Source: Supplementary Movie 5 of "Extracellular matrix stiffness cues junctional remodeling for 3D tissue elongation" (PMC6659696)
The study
The authors image whole Drosophila follicles, measure the shape, orientation and arrangement of the epithelial cells, and test how basement membrane mechanics, the scaffold protein Rack1 and the tyrosine kinase Src42A affect them. Rack1 was already known to bind Src and keep it inactive.

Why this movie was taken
It is a photobleaching (FRAP) test of cell junctions at the equator of live stage 7 follicles, dissected and held in agarose with culture medium at about 23 °C. Grey is natively GFP-tagged E-cadherin, which marks cell-cell junctions. Three panels, left to right: control, Rack1-RNAi (Rack1 depleted), Src42A-CA (constitutively active Src42A). In each, one latitudinally oriented junction (running around the follicle's circumference) is bleached with a 488 nm laser at 8-9 s. Images were captured every 1 s; the clock is printed in seconds and reads 0 to 239 s in the usable frames. Scale bars 3 µm.

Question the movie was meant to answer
What happens to the E-cadherin-GFP signal at the bleached junction over time, and does it differ between the three genotypes?

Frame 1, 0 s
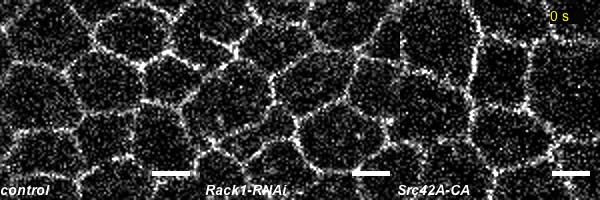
The follicle epithelium is a single layer of cells enclosing the germline, and E-cadherin holds those cells together. Cadherins on neighbouring cells bind each other at adherens junctions, while catenins link them inside each cell to contractile actomyosin. A junction that looks stable can still exchange molecules, by diffusion along the membrane and by endocytosis and delivery of new protein. Cells need some of this exchange to change shape and swap neighbours as the follicle elongates.

In other epithelia, Src activity can loosen junctions and speed cadherin turnover. Because Rack1 restrains Src, losing Rack1 might mimic active Src42A. Bleaching will erase fluorescence without removing the protein, so any returning signal will report unbleached E-cadherin moving in, and a lasting gap will suggest a stably held pool.

At 0 s the junctions are unbleached, and in all three genotypes E-cadherin outlines a connected network of polygonal cells, so neither manipulation has dissolved adhesion here. The signal is grainy, with brighter stretches and some bright vertices, probably partly cadherin clusters and partly detector noise. In Src42A-CA, one long chain of junctions is brighter than many of its neighbours. A single still cannot reveal turnover, and outlines that appear to cross panel borders join separate follicles.

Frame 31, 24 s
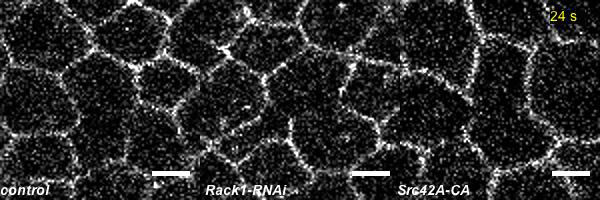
The bleach has erased most E-cadherin-GFP fluorescence from one circumferential junction in each genotype by 8 s. Almost none is left in control and under a tenth in Src42A-CA, but about a sixth survives in Rack1-RNAi, mainly toward the vertex beside a small cell, so that border starts with a head start. The pairs of cells on either side now look fused, but their membranes and dark cadherin are probably still in place: the ends of the gap do not spring apart, as they would be expected to if a tensed junction had been cut. The bleach also spreads to neighbouring borders. In Rack1-RNAi it darkens nearly all of the short contact between the upper cell and the small cell; in control and Src42A-CA it takes the near end of a side junction.

Over the next 16 s little cadherin returns, and no inward front from the gap's edges stands out from the noise, so most is probably not freely diffusing. In cultured pancreatic cancer cells the mobile share recovers with a half-time near 40 s, slower than diffusion alone would allow [PMC4728362]. These early seconds therefore cannot separate the genotypes.

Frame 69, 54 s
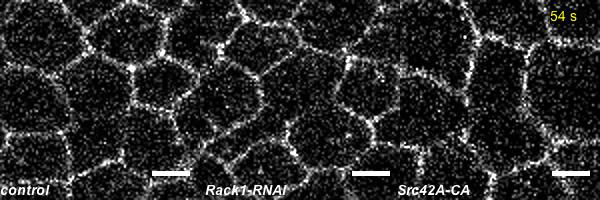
E-cadherin has started to return in every genotype, although no bleached junction looks continuous at any single moment. By 54 s, averaged over neighbouring seconds, a faint line carries about a fifth of the original signal in control and Src42A-CA and about a third in Rack1-RNAi, where roughly half of that was never bleached. The neighbouring junctions stay clearly labelled, so slow entry, rather than lack of supply, probably limits refilling. In control and Rack1-RNAi the middle of the gap has gained signal as well as the ends, so diffusion in from the vertices is probably not the only route.

Several Rack1-RNAi cells each hold a compact E-cadherin spot away from their junctions, while control cells show none as distinct. The spots could be endosomes or membrane folds, and the one in the cell below the gap shows no travel toward it. All the cells keep their neighbours while gliding together along the circumference, by 0.3-0.5 µm in control and Rack1-RNAi and about 0.2 µm in Src42A-CA over these 30 s, as expected if the follicles are rotating.

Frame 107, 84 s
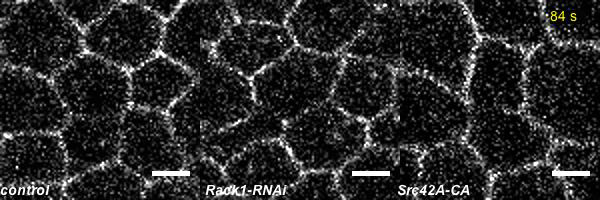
E-cadherin keeps refilling the bleached junctions slowly in all three genotypes. By 84 s, 75 s after bleaching, a faint border averaged over neighbouring seconds holds about 30% of its original signal in control and Src42A-CA and a little over 40% in Rack1-RNAi. Allowing for the signal the bleach spared in Rack1-RNAi, the gains are similar. The border flickers from second to second because it is close to the noise, not because cadherin leaves. In Src42A-CA the gap is best filled near the vertex that was least bleached, and the bleached end of the side junction at the other vertex is also returning.

Signal rises along the whole length of the gaps, so delivery by vesicles could be adding cadherin along the border, with lateral entry from unbleached membrane contributing near the ends; the movie cannot apportion them. The cells keep their contacts and layout, so the dark junctions probably still adhere. Active Src42A has not produced the rapid refilling expected of a strongly mobilised pool.

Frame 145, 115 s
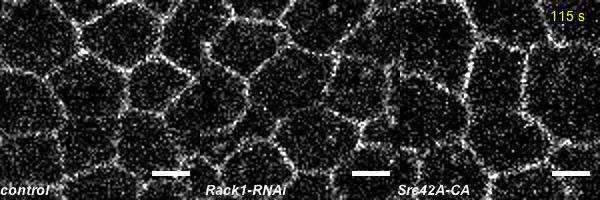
Unbleached E-cadherin continues to return to the bleached junction in all three genotypes. By 115 s the border averages a little under half of its original signal in Rack1-RNAi and somewhat over a third in control and Src42A-CA. The Rack1-RNAi line is easiest to see, nearly complete at moments around 104 s, partly because the bleach spared some of it. The borders stay dimmer than their neighbours, so much of the original pool is probably still bleached and in place.

The Rack1-RNAi line is stronger toward the vertex beside the small cell, where signal survived the bleach, so this unevenness is not evidence for lateral entry. In control and Src42A-CA, signal has risen along the middle as well as at the ends, which leaves room for vesicle delivery. The E-cadherin spot inside the cell below the Rack1-RNAi gap stays put and is not visibly supplying the junction. The returning borders follow the original cell outlines, supporting the view that bleaching left the contacts intact.

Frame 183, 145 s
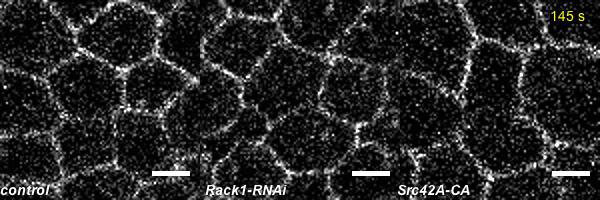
E-cadherin exchange is now clearest at a second Rack1-RNAi border darkened by the bleach. The short contact between the upper cell and the small cell held about a quarter of its signal at 115 s; by 145 s this has risen to nearly half, and a thin line joins its two vertices. The main Rack1-RNAi border is at about half of its original signal. Because the short contact gains in its middle as well as near its vertices, lateral entry and vesicle delivery both remain possible.

Control and Src42A-CA carry real but thinner lines, each at nearly 40% of the starting signal and spanning the gap when neighbouring seconds are averaged; single moments show only grains. All returned lines remain weaker than most neighbouring junctions, so much of the bleached cadherin has probably not exchanged. The clearer Rack1-RNAi border does not prove faster turnover, since it was bleached less completely. The cells keep their neighbours in all three genotypes.

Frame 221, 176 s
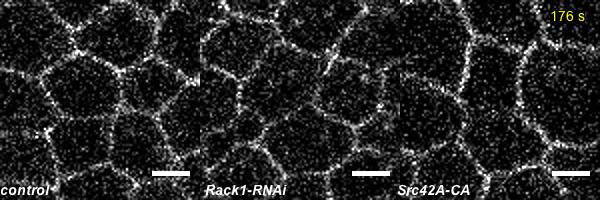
E-cadherin is still accumulating slowly at the control border, which has now almost caught up with Rack1-RNAi: at 176 s the two hold about 42% and 48% of their original signal. The control line runs from vertex to vertex in averaged seconds. Signal along its middle as well as its ends means that entry from the vertices is not the only possible route; in this same epithelium, E-cadherin is known to reach the junctions through Rab11-dependent delivery, recycling from lateral membrane and flow within the membrane [PMC4792928], though this movie does not show which acts here.

In Rack1-RNAi the border has gained little in this interval. Src42A-CA also stays level at about 40%, with a thin line across the middle of its gap as well as near its vertices. Active Src42A therefore shows no sign of faster or more complete exchange, and noise prevents ranking the genotypes. All returned borders remain dim, consistent with a large pool that exchanges slowly or not at all.

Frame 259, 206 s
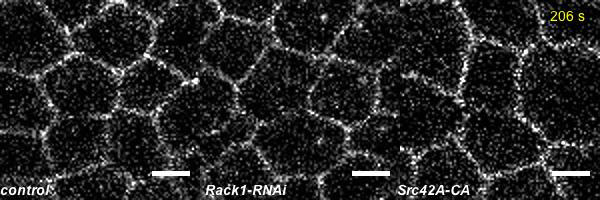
E-cadherin exchange has slowed to the point where the Rack1-RNAi and Src42A-CA borders no longer measurably gain, and control gains only slightly. At about 206 s each bleached junction holds close to 45% of its original signal. The Rack1-RNAi line looks almost unbroken at 196-201 s and thinner at 206 s, but its averaged signal hardly changes, so that is noise or focus. All three lines reach the middle of their gaps. Src42A-CA looks like scattered grains at any one moment only because its junction was dimmer to begin with.

Inside the cell below the Rack1-RNAi gap, the E-cadherin spot seen since the start still holds its place while the cell moves, and similar spots mark several neighbouring Rack1-RNAi cells. They are probably endosomes or other vesicles; with no journey to the junction, they are not evidence of delivery.

About 200 s after bleaching, recovery is incomplete in every genotype, with no sign that active Src42A speeds exchange. Cell contacts remain unchanged.

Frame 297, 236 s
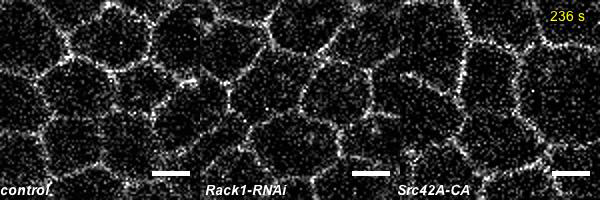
E-cadherin exchange has reached a near-plateau. Between 206 and 236 s the averaged borders stay at about 45-50% of their original signal in control and Rack1-RNAi and drift between about 35 and 45% in Src42A-CA, a difference too small to separate from noise. The lines look fuller at some moments, as in Src42A-CA at 221-226 s and Rack1-RNAi at 226-236 s, but this is flicker on a level signal.

Nearly four minutes in, all three borders remain dimmer than most unbleached neighbours. Those neighbours have themselves faded by about 10-20%, so the true return is somewhat higher than it looks. A substantial share of cadherin is probably held by adhesion, actin or trapping in the membrane, and neither Rack1 loss nor active Src42A visibly speeds exchange. One junction per genotype cannot exclude a modest difference.

The cells are still gliding along the circumference while keeping their neighbours, by about 0.5 µm in Rack1-RNAi, 0.2 µm in control and 0.1 µm in Src42A-CA over these 30 s. This steady motion fits follicle rotation, though sample drift is not excluded; it is not rearrangement.

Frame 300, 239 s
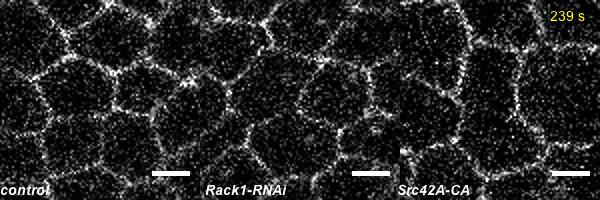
E-cadherin exchange makes no visible further progress in these last three seconds, as expected for borders that have levelled off after minutes of slow return. In Rack1-RNAi the line is nearly whole at 237 s and then breaks up near its middle, while in Src42A-CA only a short stub stands out at one vertex at 239 s; changes this quick are noise or focus, not cadherin leaving.

By the end, about 230 s after bleaching, recovery is partial in all three genotypes. Corrected for fading and for the signal the bleach spared, about half of the lost fluorescence has returned in each. The rest probably sits in slowly exchanging or trapped complexes, and these junctions give no sign that Rack1 loss or active Src42A enlarges the mobile pool. The cells keep their neighbours throughout, so any effect of either manipulation on tissue shape need not involve faster cadherin turnover, though one junction each cannot settle that.

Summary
Follicle cells adhere through E-cadherin, which binds its partner on the next cell and connects through catenins to actomyosin. Bleaching at 8-9 s darkened one circumferential junction per genotype, so later signal reports unbleached cadherin moving in. The bleach was nearly complete in control and Src42A-CA but spared about a sixth of the signal in Rack1-RNAi. Little returned in the first 16 s, which argues against a mostly freely diffusing pool. Averaged over neighbouring seconds, a thin border was present in all three genotypes by 54 s, rose until roughly 100-150 s in Rack1-RNAi and Src42A-CA and about 190 s in control, then levelled off. Corrected for fading and spared signal, about half of the lost fluorescence came back in each. The remainder is probably held in slowly exchanging complexes; in cultured pancreatic cancer cells about 59% of junctional E-cadherin is immobile, roughly half of it through non-adhesive trapping [PMC4728362]. Signal returned along the middle of the gaps as well as the ends, so lateral entry and vesicle delivery could both contribute; the movie does not separate them. Cells kept their neighbours throughout.

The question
E-cadherin-GFP is lost at the bleached junction and returns slowly and partially in all three genotypes: compare 0 s (intact), 24 s (open), and averages around 84, 145 and 206 s (borders at roughly 30-40%, 40-50% and 45% of the starting signal). This movie shows no convincing genotype difference. Rack1-RNAi looks earliest because its junction was bleached less completely, and Src42A-CA looks weakest because its junction was dimmer at the start. Estimated half-times of about 75 s in control and 45-50 s in the two manipulations overlap within their uncertainty. One junction each, noise, focus and display scaling mean that a modest change in turnover remains possible and needs replicate, fading-corrected curves.

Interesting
1. The cells glide together along the circumferential axis throughout, at about 0.6 µm/min in control, 0.9 in Rack1-RNAi and 0.2 in Src42A-CA. This is probably follicle rotation, which has normally reached full speed by stage 7 [PMC12424739]; the study's own Rack1-depleted follicle also rotates. Active Src might slow it. Motion is clear, its cause and the difference uncertain, since sample drift could contribute. Test: track many follicles against the basement membrane as a fixed reference.

2. Several Rack1-RNAi cells hold a compact E-cadherin spot that stays in place for all four minutes; control shows none as distinct for most of the movie and Src42A-CA at most a diffuse one. They may be endosomes, hinting at altered trafficking, since follicle cells recycle E-cadherin through early and recycling endosomes [PMC4792928]. Moderate confidence that the spots are real, low for their identity; a different focal depth could also explain them. Test: co-image Rab5, Rab7 and Rab11 and count spots at matched depth in all genotypes.

3. A short border beside the main Rack1-RNAi gap was also bleached, and it lagged behind: about a quarter of its signal at 115 s, then nearly half by 145 s. Neighbouring junctions in one follicle may therefore exchange on different schedules, or focus changed; low confidence. Test: compare recovery at several junctions per follicle, with endocytosis blocked.

